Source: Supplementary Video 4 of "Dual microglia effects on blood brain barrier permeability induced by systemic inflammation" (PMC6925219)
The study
The authors image the cortex of living adult male mice through a glass window with a two-photon microscope, over days, to follow microglia and blood-brain barrier permeability during systemic inflammation. Inflammation is induced by daily intraperitoneal injections of lipopolysaccharide (LPS, 1 mg/kg).

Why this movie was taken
It shows the dextran channel of Supplementary Video 3 alone, in gray; the microglia channel (green in Video 3) is not shown. The 10 kDa fluorescent dextran was injected into the bloodstream before each session. It marks the inside of blood vessels; signal outside vessels is read as passage across the barrier. Single panel, left primary motor cortex, one frame per imaging day, so consecutive frames are about a day apart. Day labels run from Day -7 (before LPS) to Day 7; an 'LPS' label marks the injection period. Scale bar 50 µm. The exact number of planes in each projection is not stated for this movie.

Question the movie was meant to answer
Does the distribution of the dextran signal inside and outside the vessels differ between baseline days and LPS days, and if so when and where?

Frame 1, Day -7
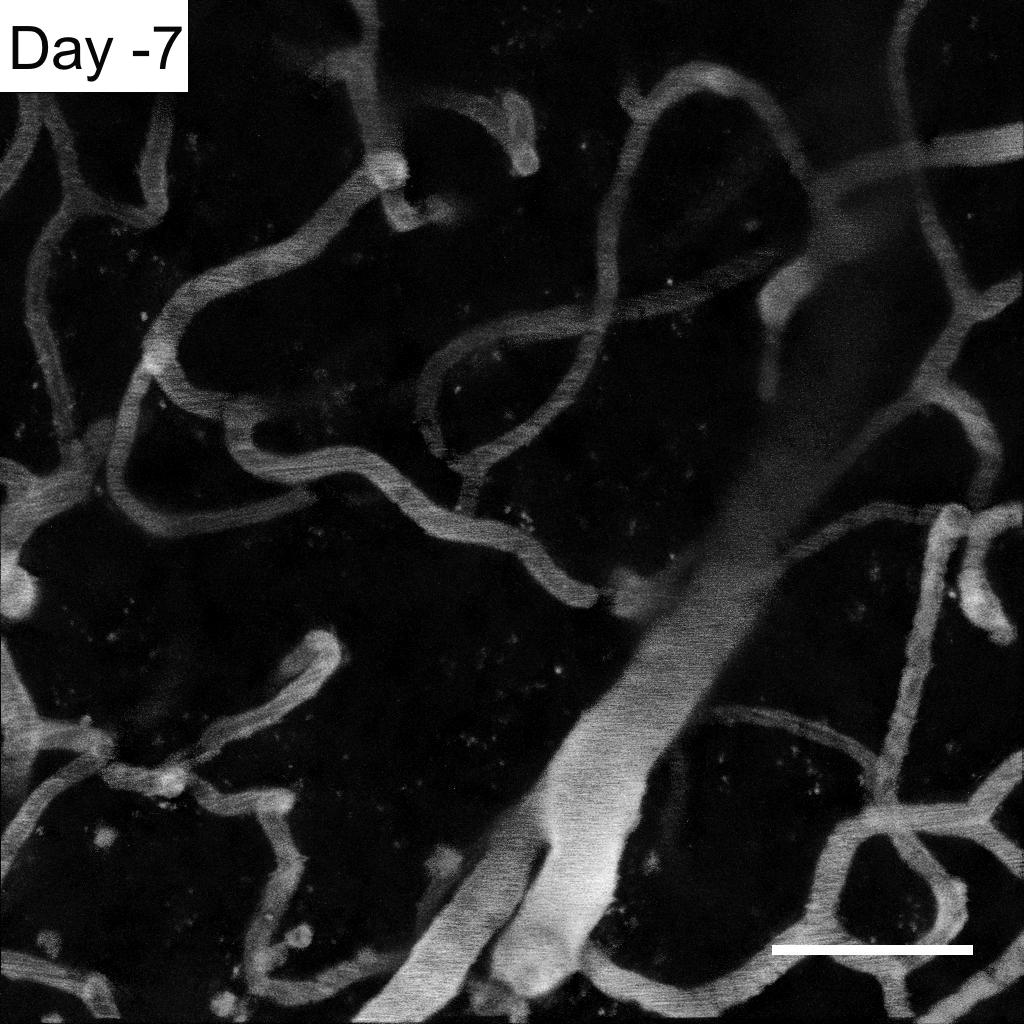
This is the blood side of the blood-brain barrier in motor cortex: a large trunk about 25 µm wide, with a network of capillaries about 5-8 µm wide looping through the tissue around it. The trunk is probably a venule, though without flow direction or a wall marker that is a guess. From other work, cortical endothelial cells seal their borders with tight junctions and keep vesicular transport low, supported by pericytes and astrocyte endfeet, so a 10 kDa dextran should stay largely in plasma. Microglia, unseen here, also contact these vessels. Daily LPS will cause systemic inflammation, and the experiment asks whether, and when, the barrier starts letting dextran through.

A week before LPS, the barrier looks intact. Dextran fills the lumens up to sharp edges, and the parenchyma between vessels stays nearly black, with no haze around the trunk or the capillaries. Fine streaks in the lumens fit blood cells, which exclude dextran, moving during the scan, so these vessels are probably perfused. The trunk's fading stretch probably leaves the imaged depth. Sparse specks and a few small blobs already lie outside vessels, perhaps autofluorescent granules or cells that have taken up dextran; they set the baseline for judging later leakage.

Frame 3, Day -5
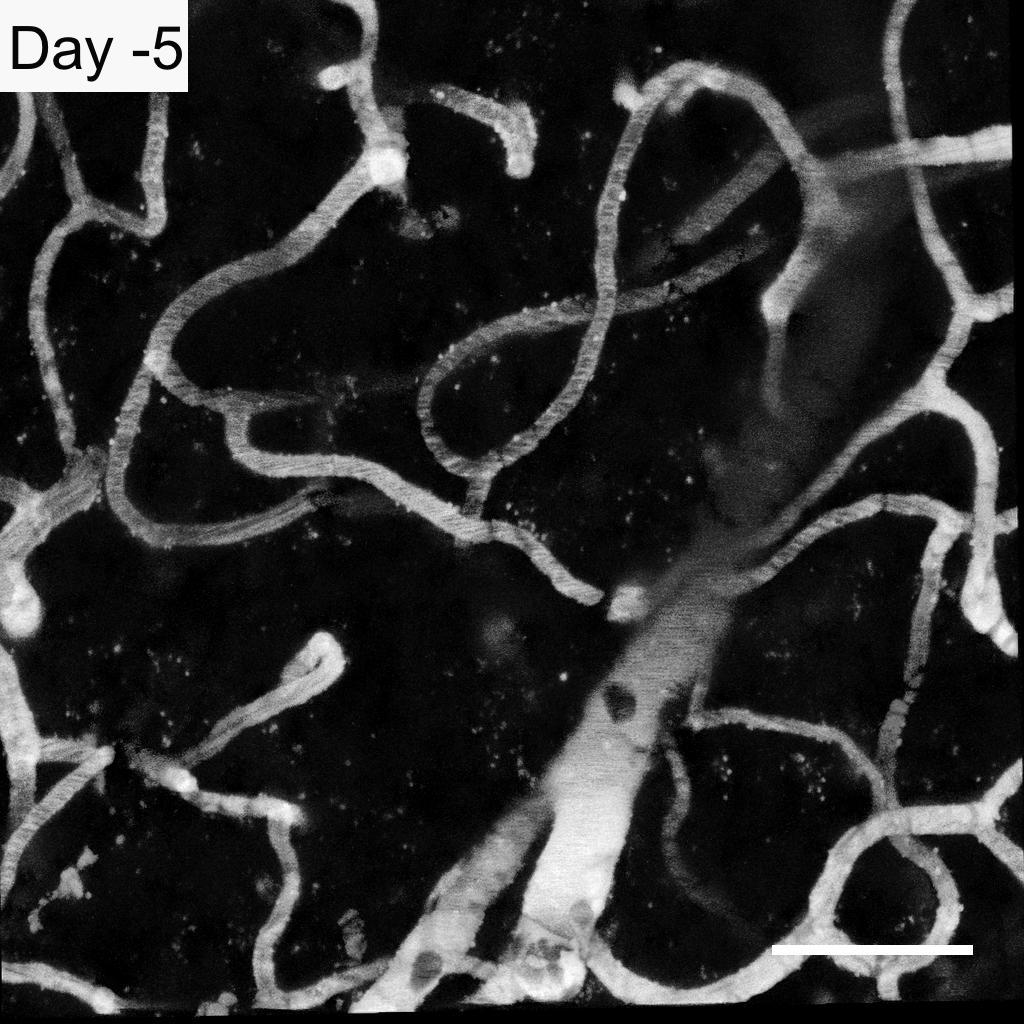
The barrier still holds two days later, still before LPS. Lumens carry more dextran signal, yet the parenchyma stays dark, with no haze spreading from capillary walls. The overall brightening probably reflects dose or imaging, since it is confined to plasma.

Small puncta now dot many vessel walls; they were conspicuous on Day -6 and persist in part. They may be dextran in endocytic vesicles of endothelial cells, pericytes or perivascular macrophages, fed by repeated injections. That would be cellular uptake rather than free leakage, though brighter imaging could also reveal more of them. Irregular clumps outside the lower vessels change shape and place between days, as mobile phagocytes holding dextran might.

Round, dextran-free gaps about 8-9 µm across now sit in the trunk. Flowing cells leave streaks, so these are probably leukocytes lingering on the wall, which would fit a venule; cells overlying the vessel are an alternative. One right-hand capillary is broken into segments, perhaps by slowly passing blood cells.

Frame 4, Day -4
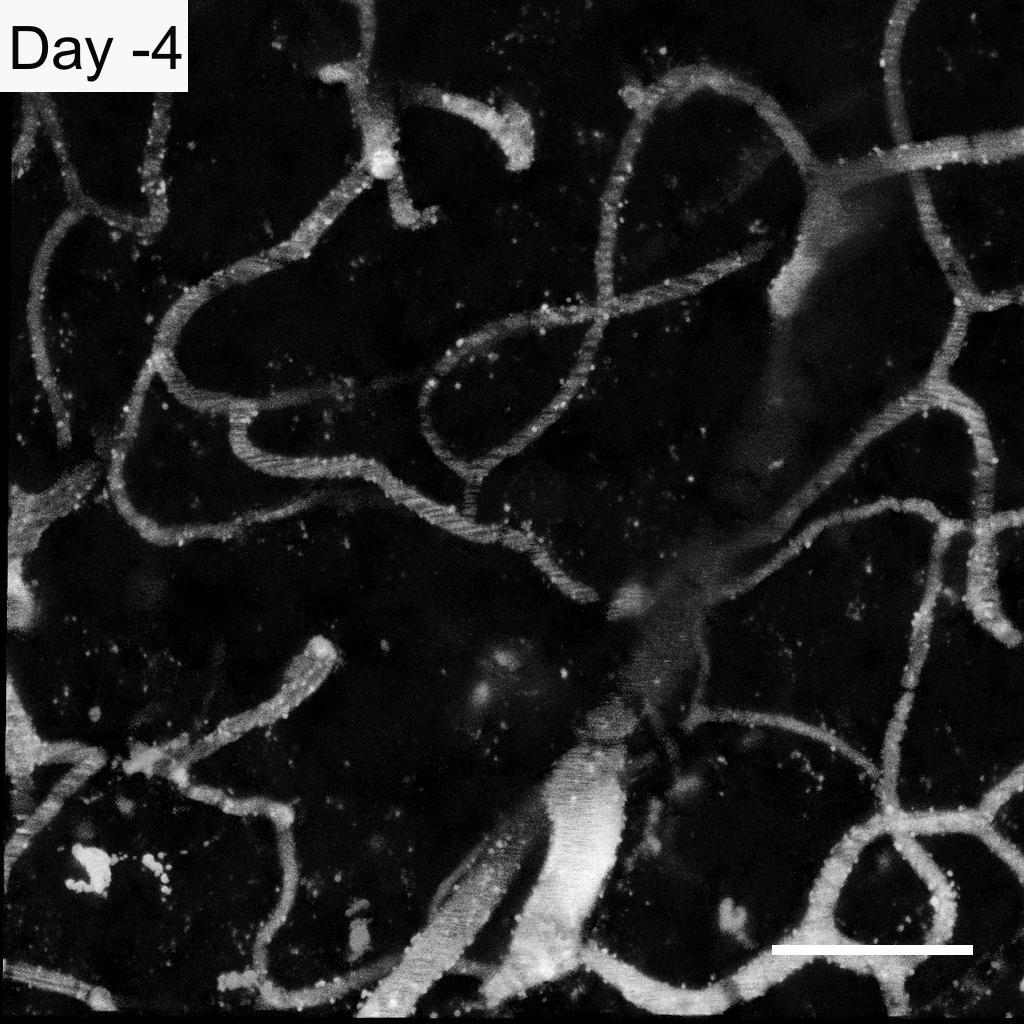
The barrier still shows no diffuse leakage on Day -4, with three baseline sessions still to come: the parenchyma stays dark right up to the capillary walls. Plasma signal is lower than on Day -5, but the puncta along the walls stand out more. This weakens my suggestion that brighter imaging revealed them and favours dextran retained in vesicles of endothelial or perivascular cells after repeated injections, though display scaling could contribute.

Outside the lower-left vessels, the irregular clump has become a bright body about 12 µm across with a beaded string beside it. It brightened while plasma dimmed, so it is probably a phagocyte concentrating dextran; debris or autofluorescence remains possible. In the companion two-channel movie of this field it is no richer in the microglia marker than the tissue around it, so it is probably not a microglial soma. Similar, fainter bodies appear near the trunk.

The round gaps in the trunk have gone, as expected if leukocytes detached, but the trunk's dimmer upper part suggests a shift in depth that could also hide them. The segmented right-hand capillary is filled again, so any obstruction was temporary.

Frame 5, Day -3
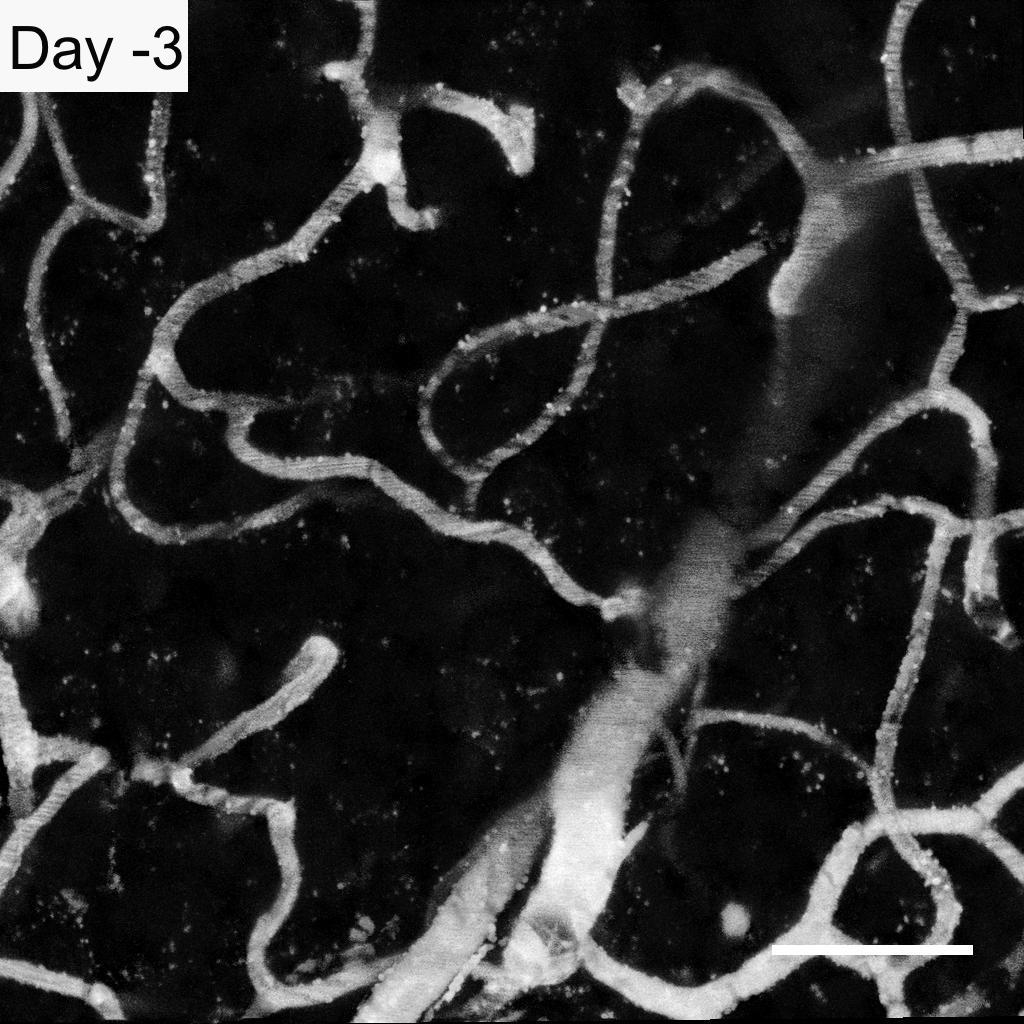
The barrier still confines dextran to plasma on Day -3, late in the baseline week: lumens are brighter than on Day -4, yet the parenchyma stays dark up to the vessel walls. A brighter plasma pool without any perivascular haze argues against diffuse leakage.

The extravascular deposits are changing instead. The bright body and beaded string near the lower-left vessels have gone, leaving faint specks while neighbouring capillaries remain in view, and the blobs left of the trunk have faded too. Phagocytes may have moved away or degraded their cargo, though the fuller view of the upper trunk points to a shift in imaged depth that could contribute. The bilobed body right of the trunk is now a single round one, about 8 µm across.

Wall puncta persist but stand out less against brighter plasma, so part of their Day -4 prominence was probably contrast. Mottled, dextran-poor patches at the trunk's lower end and in one right-hand vessel may be blood cells lingering there, or cells overlying the lumen.

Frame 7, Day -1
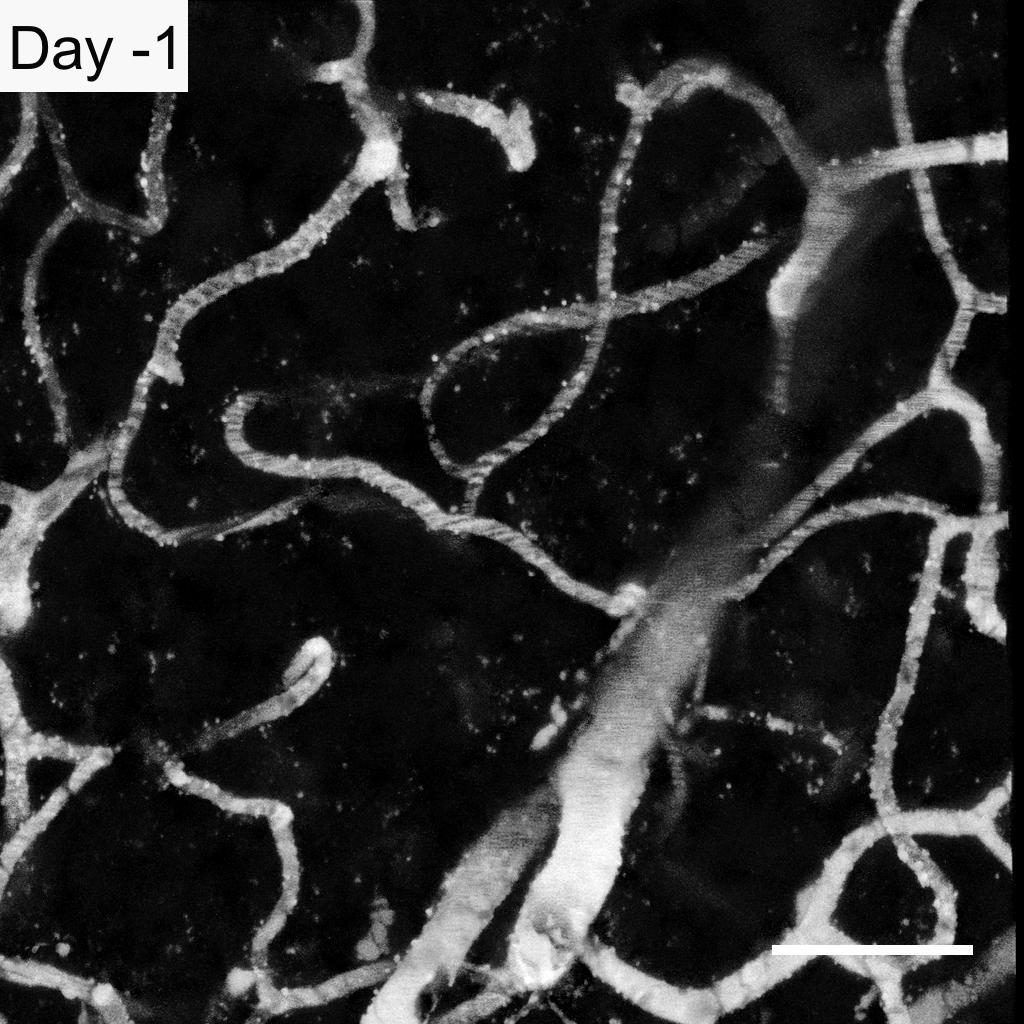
The barrier still confines dextran to plasma on Day -1: parenchyma stays dark right up to the capillary walls. Before LPS, then, dextran outside vessels is confined to discrete deposits.

The capillary network itself is remodelling. The short link joining the left loop to the next capillary, filled on Day -3, was cut by Day -2, leaving a blunt, bright stub; by Day -1 only a small spur remains. Both former ends stay filled and sharp, so a depth shift is an unlikely cause. In mouse cortex, obstructed capillaries can be pruned by pinching at one end and retracting into the flowing neighbour (PMC5919759). This sequence fits, though plasma dye cannot show the endothelium.

Deposits keep turning over. A granular cluster near the lower-left vessels was conspicuous on Day -2 and has gone again, while elongated bodies on the trunk's left flank are now a beaded row. Mobile phagocytes carrying dextran would fit, but daily sampling cannot track single cells. The thin capillary right of the trunk is broken into bright segments, perhaps by slowed blood cells or a change in depth.

The dextran-poor patch at the trunk's lower end has persisted since Day -3, so an overlying cell now seems likelier than passing blood cells.

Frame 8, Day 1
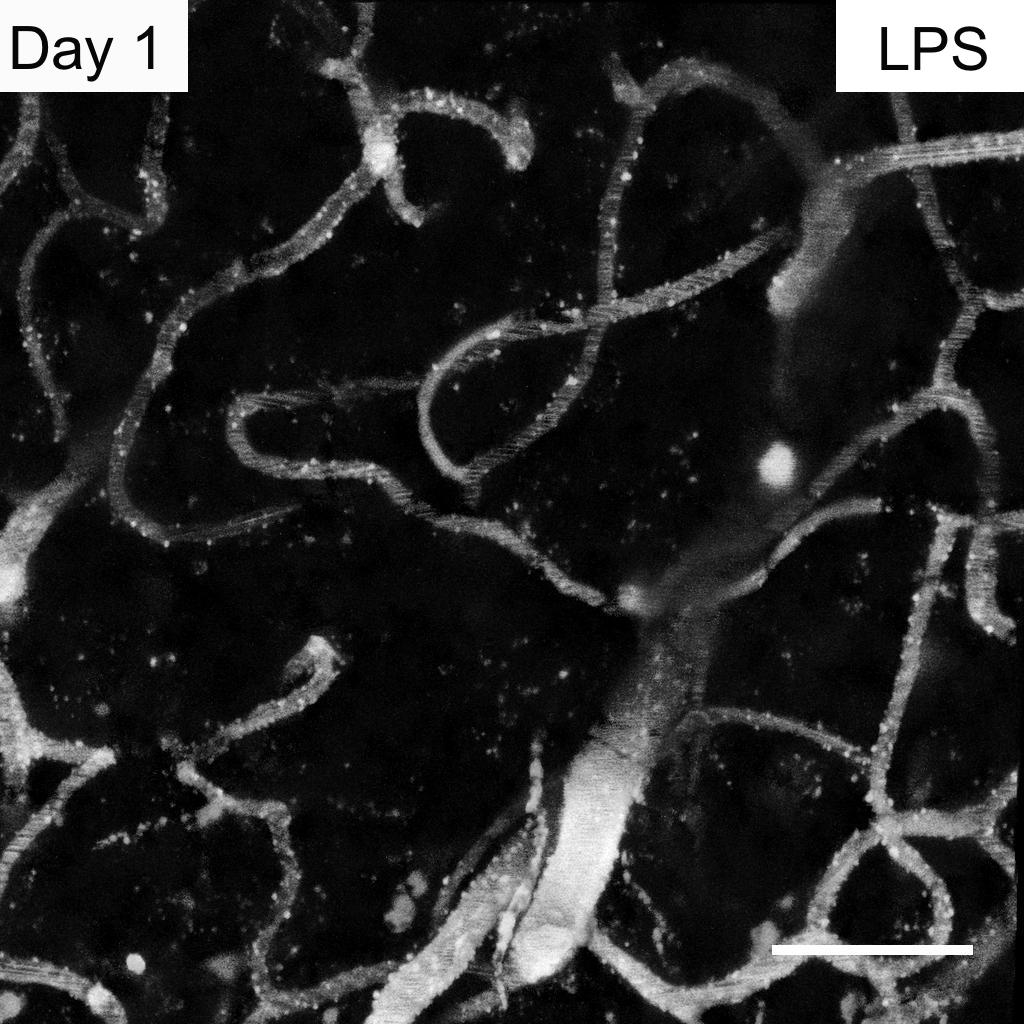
The barrier still holds back free dextran at this first LPS time point: parenchyma stays as dark as at baseline. If LPS has begun acting on the endothelium, it has not produced bulk leakage here. Plasma is dimmer than on Day -1, which probably reflects dose, clearance or imaging, and wall puncta stand out more against it, as on Day -4.

Blood is taking a new path around the severed link. The left loop's spur has gone, and the capillary that lost its feed now curves back through a formerly faint upper limb to the central loop, forming a hairpin whose bend carries blood-cell streaks. The change began before LPS, so LPS need not have caused it.

Discrete deposits are more prominent than on Day -1. A compact body about 10 µm across has appeared beside the upper trunk, soft round bodies lie near the lower vessels, and beaded strings run along both sides of the lower trunk. Dextran-loaded phagocytes would fit, but similar deposits came and went before LPS, and the upper body could be a vessel seen end-on.

The segmented capillary right of the trunk is continuous again. The dextran-poor patch at the trunk's lower end has gone, which weakens the overlying-cell reading, though a depth shift could hide it.

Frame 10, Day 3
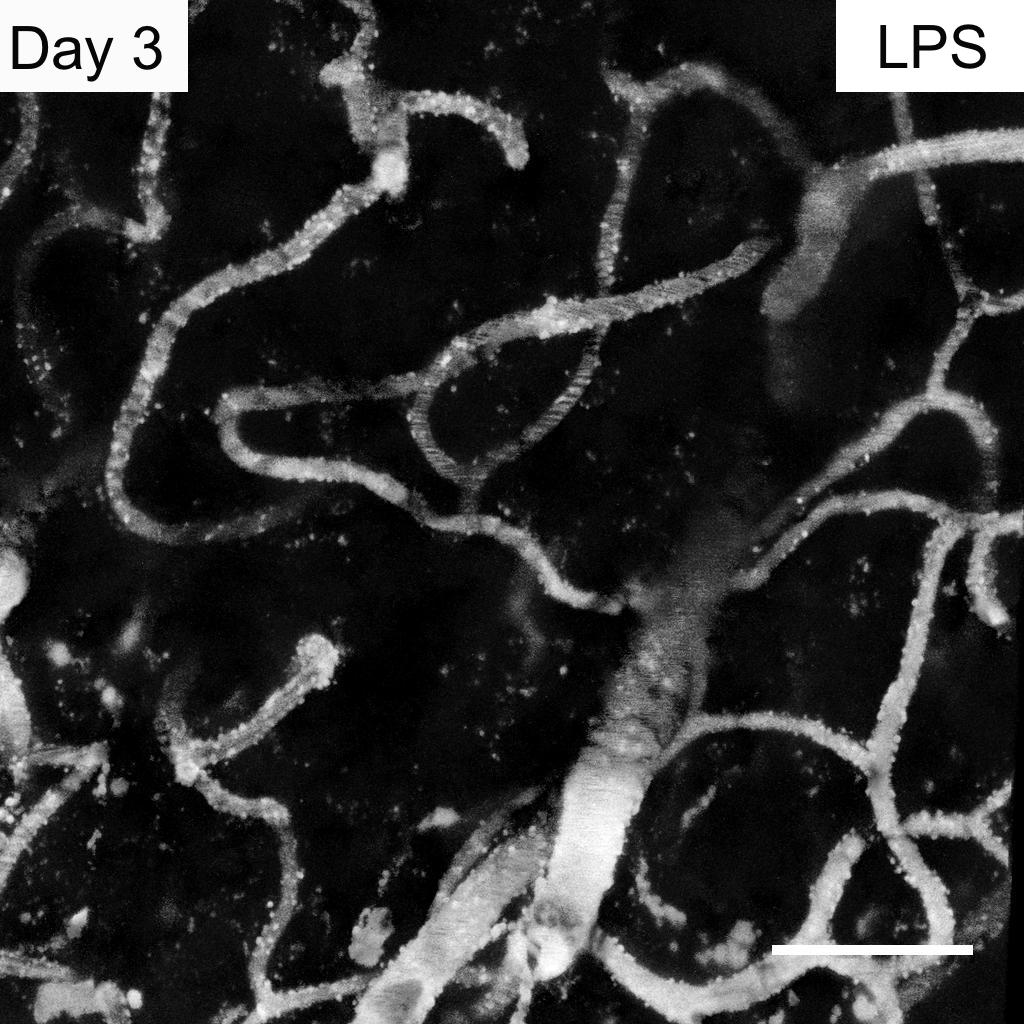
The barrier still admits no clear diffuse dextran by Day 3 of LPS: between vessels the parenchyma stays near its baseline level on Days 2 and 3, while plasma swings from dim to bright. Puncta coat the capillary walls, but they were about as dense on Day -1, so they do not show an LPS-driven rise in vesicular uptake there. The trunk's surface is the exception, carrying more puncta on Day 2 than on any baseline day, though its depth varies.

Deposits persist near the lower-left vessels and right of the lower trunk, including a lobulated body that fits a vacuole-filled phagocyte, but their extent beside the trunk is no greater than on Day -2. The compact body beside the upper trunk vanished by Day 2, so it remains unresolved.

The hairpin's upper limb has opened into an obvious flow path, brighter than on Day 1 even when plasma was dimmer on Day 2. On Day 2 it held smooth plasma cut off abruptly at one end, and on Day 3 it shows blood-cell streaks again, suggesting a transient stall.

Rounded dextran-poor patches in the trunk and its neighbour could be adherent leukocytes, but similar gaps occurred at baseline.

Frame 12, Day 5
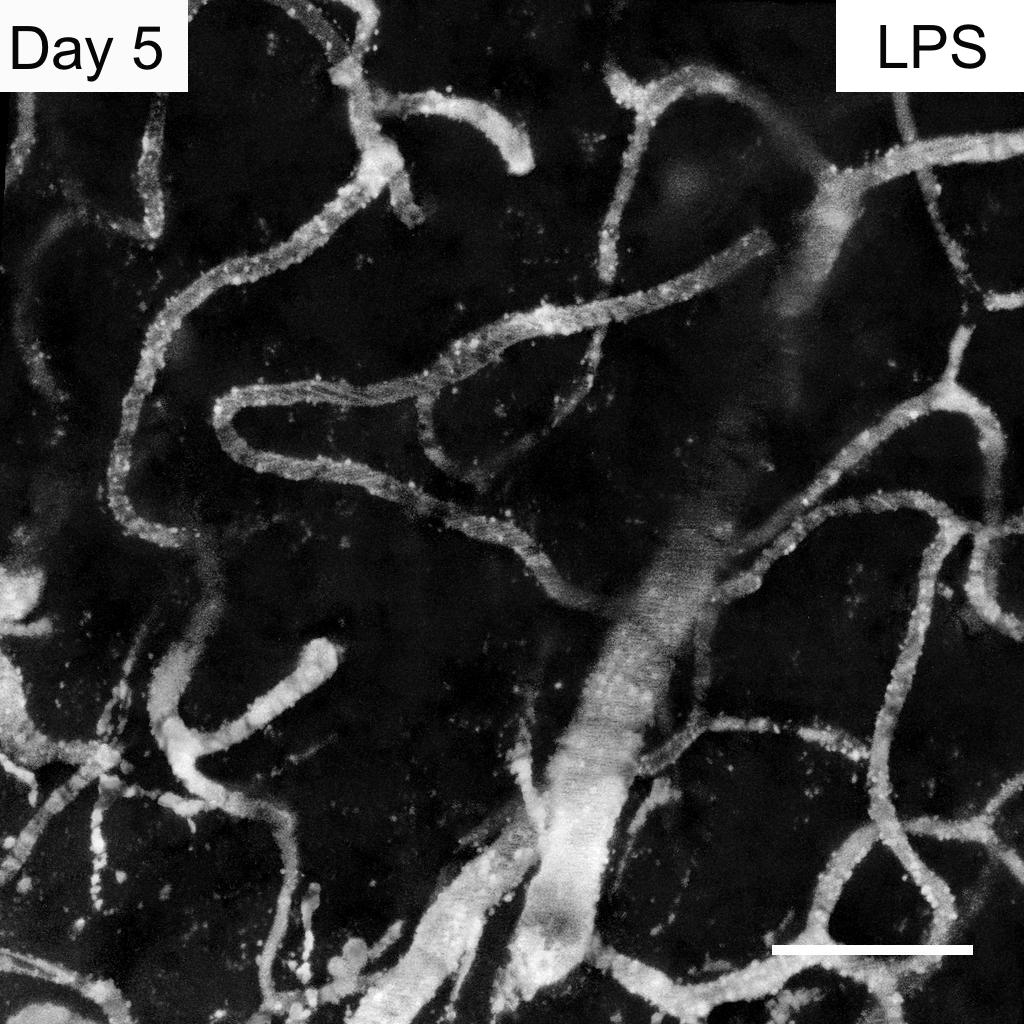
The barrier has begun to let free dextran into the tissue. On Day 4 of LPS the diffuse signal between vessels rises above every earlier day across the field, and it stays up on Day 5: roughly 1.5 times baseline in the upper parenchyma and twice baseline around the lower-left vessels. Plasma is no brighter than on several baseline days, so light spilling from lumens is an unlikely cause, though a change in detector offset could contribute. The signal is faint, and it cannot show whether dextran crosses through vesicles or between endothelial cells.

Capillary wall puncta stay about as dense as late in baseline. By Day 5, beaded strings and elongated bodies flank the trunk and lower-left vessels. Dextran-loaded phagocytes would fit.

Flow continues to shift. Both hairpin limbs carry blood-cell streaks and are now similarly wide, while the right side of the central loop thins and its short link to the hairpin fades. A broad vessel fills from the lower-left junction to the left loop, by depth shift or remodelling.

An oval dextran-poor patch about 7 by 11 µm in the trunk on Day 4 has gone by Day 5. The companion movie shows a microglia-marker-positive body of the same outline there, so a myeloid cell in or on the lumen, perhaps an adherent monocyte, is likely.

